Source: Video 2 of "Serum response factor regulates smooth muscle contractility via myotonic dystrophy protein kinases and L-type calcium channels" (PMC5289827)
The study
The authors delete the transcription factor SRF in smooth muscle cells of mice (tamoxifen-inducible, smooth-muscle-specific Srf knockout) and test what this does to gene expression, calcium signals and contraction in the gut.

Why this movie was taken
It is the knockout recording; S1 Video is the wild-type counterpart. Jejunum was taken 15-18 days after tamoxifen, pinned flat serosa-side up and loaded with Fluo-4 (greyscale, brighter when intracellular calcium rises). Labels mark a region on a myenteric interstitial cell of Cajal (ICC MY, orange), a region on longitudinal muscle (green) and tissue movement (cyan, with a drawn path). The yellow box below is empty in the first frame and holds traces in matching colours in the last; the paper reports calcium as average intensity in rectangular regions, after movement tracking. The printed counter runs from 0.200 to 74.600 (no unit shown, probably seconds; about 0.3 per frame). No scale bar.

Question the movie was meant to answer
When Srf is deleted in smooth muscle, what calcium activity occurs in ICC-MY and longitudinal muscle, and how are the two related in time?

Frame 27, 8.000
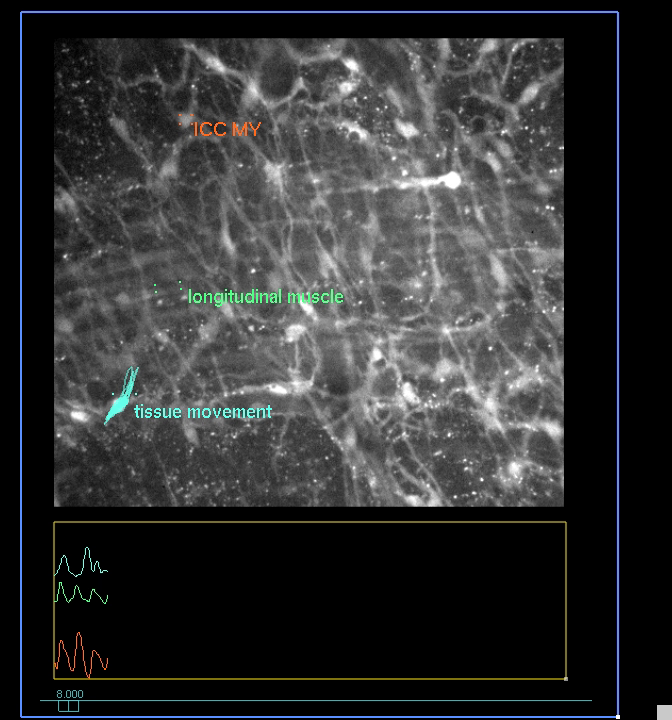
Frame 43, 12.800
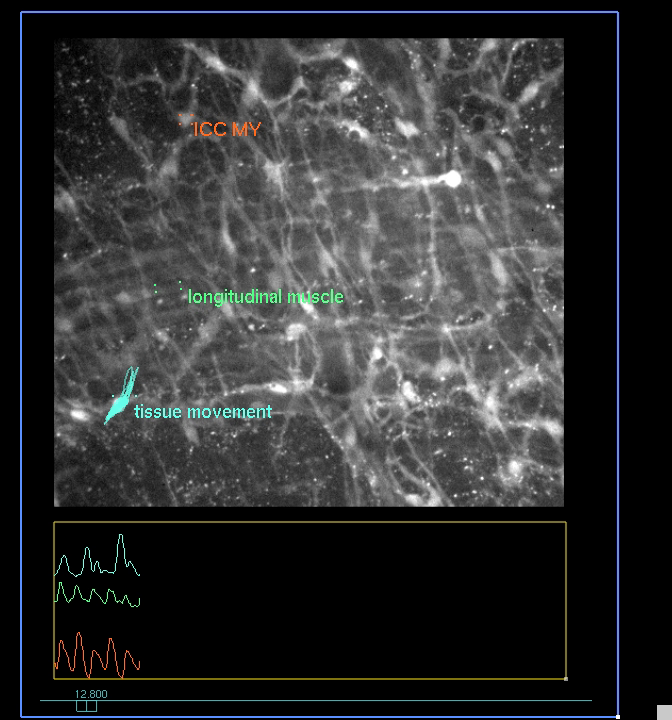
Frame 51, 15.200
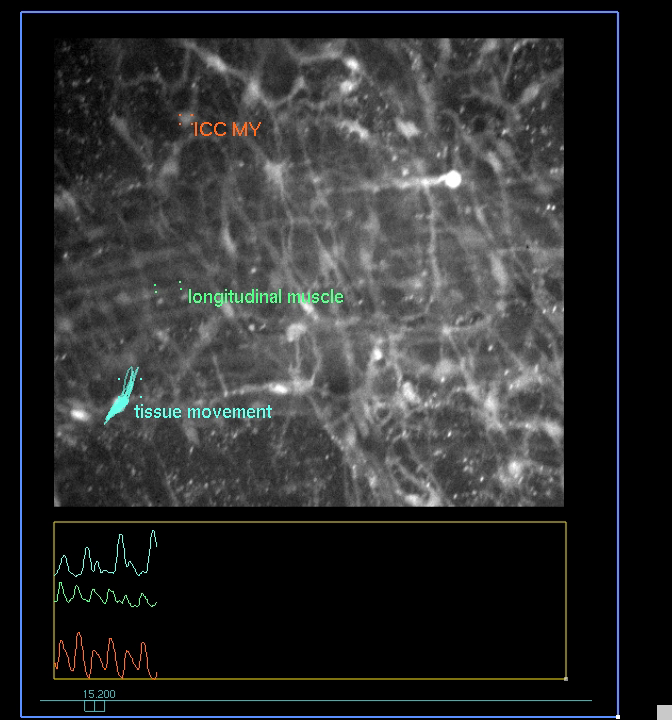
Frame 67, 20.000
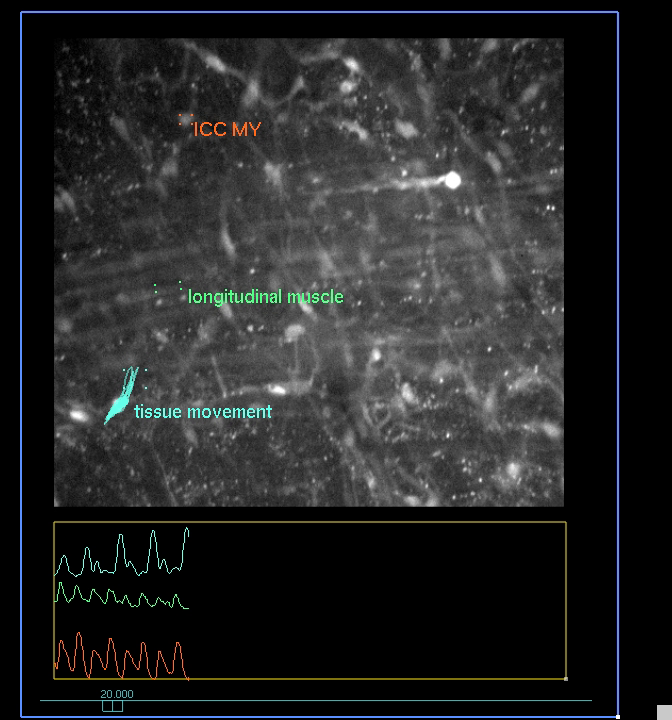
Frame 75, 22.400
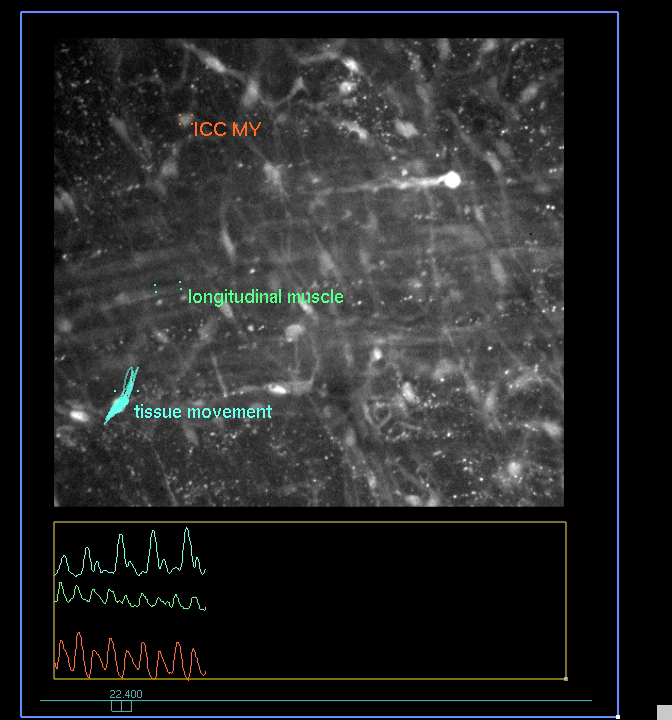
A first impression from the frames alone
One muscle fibre seems to run its own near-regular rhythm, faster than the pacemaker. Seen: the flashes noted at about 6.5, 8.3, 10.1, 12.2, 14.3, 18.2, 20.3 and 24.2 fall close to multiples of about 2 units, while the network fires every 2.35 to 2.4. The fibre drifts through the network cycle, so some flashes fall while the network is dark and puncta are sharp. Established: intestinal muscle normally follows slow waves and does not pace itself. Inference: an Srf-deficient muscle cell has become electrically isolated and is either spontaneously active or running a store-driven calcium oscillation. The near-regular interval argues for an autonomous oscillator rather than random firing. Several adjacent fibres flash here (28.1 to 28.7), so pooling two cells could distort the interval.

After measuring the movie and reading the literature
Knockout gut muscle fibre fires its own calcium waves
In one movie of gut muscle lacking SRF, one muscle-like fibre ignores the pacemaker network for about 50 seconds, sending calcium waves along itself about every 1.9 seconds while the network fires every 2.35 seconds; none of nine fibre segments in the one normal movie escaped its pacemaker.

Limits first. Nothing here tests cell identity, calcium source or whether Srf loss is the cause: there is one knockout movie, one wild-type movie, no drug, no voltage, no cell marker and no scale bar.

In normal small intestine, pacemaker cells (ICC-MY) set the beat and muscle follows. The first reader thought one fibre in the knockout kept a faster beat. For most of the movie it does. All eight reported flashes are real. Between frames 22 and 94 there are twelve, 1.96 s apart (sd 0.15 s), with or without network regression. From frame 22 to 189 the fibre makes 26 intervals in 21.3 network cycles, CV 0.09, and its flashes show no preferred network phase (R 0.13, p 0.54).

It is not that simple throughout. After frame 189 the fibre slows to 2.36 s, the network's own rate. Without regression and over the whole movie it makes 32 intervals in 30.7 cycles, and its spectrum keeps power near the network period.

The flashes travel. In the left half 28 of 33 measurable flashes run rightward; in the right half 27 of 34 run leftward. Waves therefore start near both ends and meet in the middle. The ends differ slightly in rate, so this may be one cell or two joined. Fibre brightness does not follow tissue shift.

Among 13 chosen knockout segments, 7 show no network phase, 1 is weak and 5 are locked; only fibre B is a second clear rhythm (2.07 s). In the wild type 0 of 9 segments free-run. Three of those nine do show a steady lag along the fibre, always locked to the network and much smaller without flank subtraction, so travel alone does not separate the movies. Adding the knockout signal abolished locking at 2 of 3 valid wild-type sites: sensitivity is good, not complete.

The best explanation is a muscle cell making its own intracellular calcium waves because slow waves no longer drive it. That is inference. An interstitial cell lying along the muscle, or waves that any under-driven muscle makes, remain possible. The paper shows less L-type channel protein, but its functional test (Fig 6F-G) is force in antrum and colon.

The paper already reports uncoupling, and Fig 4A plots skipped and shifted beats. The faster rate and the inward waves were not found there. Self-paced smooth muscle is known elsewhere (PMC10844222), and an unopened paper on longitudinal muscle of mouse colon may be closer still. I score this a new case of a known kind, in one clear fibre.

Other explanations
(1) Network signal, motion or focus artefact: about 3%. Different period from its own flanks, no correlation with shift, opposite travel in the two halves. (2) Flashes pooled from neighbouring fibres: about 5% for A; a 7-pixel-high strip is regular and rows at y 205 and 160 fire at other times. Two cells end to end is open. (3) Other cell type lying along the muscle (ICC, nerve, PDGFRa cell, fibroblast): about 25%; the dye is not cell-specific. (4) As the cause of the KO/WT difference, waves that any under-driven gut muscle would show, or dissection/focal plane, rather than Srf loss: about 40%; one KO and one WT movie cannot exclude it. (5) The paper's reading, network-following with delay or missed beats: unlikely for A in frames 22-189, which fires more often than the network, but compatible with frames 189-249 and fits the 5 of 13 locked KO segments.

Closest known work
Nearest opened: PMC5289827 (source, passages and Figs 4, 6): same preparation, and already shows KO muscle out of phase with ICC. Left as new: rate above the network for about 50 s, and waves starting at both ends of one fibre. PMC10844222 (opened, passages): normal internal anal sphincter muscle makes its own propagating calcium waves from several pacemakers; same idea of self-paced smooth muscle, but multicellular waves, another organ, no SRF loss. PMC7806270 (opened, passages): mouse colon, muscle calcium follows ICC-SM; the coupled state. PMC11458798 (opened, passages): embryonic gut waves abolished by nifedipine and by a gap-junction blocker; also mentions blinking of longitudinally aligned cells at the gut periphery. PMC13134435 (search abstract only): cell-level rhythmicity in urinary smooth muscle. Lead from memory, not opened: Hennig et al. 2002, J Physiol, intracellular and intercellular calcium waves in longitudinal muscle of mouse large intestine; not found by search and a guessed id was unavailable. If it is as I recall, the waves themselves are known and only the Srf-knockout jejunum setting is new.

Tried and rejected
Withdrawn on checking: (a) 'no travelling waves in WT': 3 of 9 WT segments show a steady, network-locked lag; the difference is free-running and inward travel from both ends, not travel as such. (b) Detection in 'three of four' injections: only 2 of 3 valid sites. (c) 'Loss of L-type current': Fig 6F-G is force in other gut regions. Rejected as evidence: regression residuals alone (they remove locked signal by design); a pixel-wise off-network power map, which movement and labels dominate. Not counted as free-running cases: KO segments at rotated y 217 x 170-200 (1.63 s, strong off-network power but SNR 2.9) and y 285 (SNR 2.0), because neither was followed as a single fibre; y 170 (top peak 2.35 s, network); y 183 (sparse, 20 events). C213 is mixed: R 0.24, p 0.16 with regression but R 0.38, p 0.01 without. Regions D (R 0.62) and E (R 0.61) without regression are locked. A's next interval varies little with network phase (1.92-2.12 s, n 5-13 per bin), too little to claim or exclude weak entrainment.

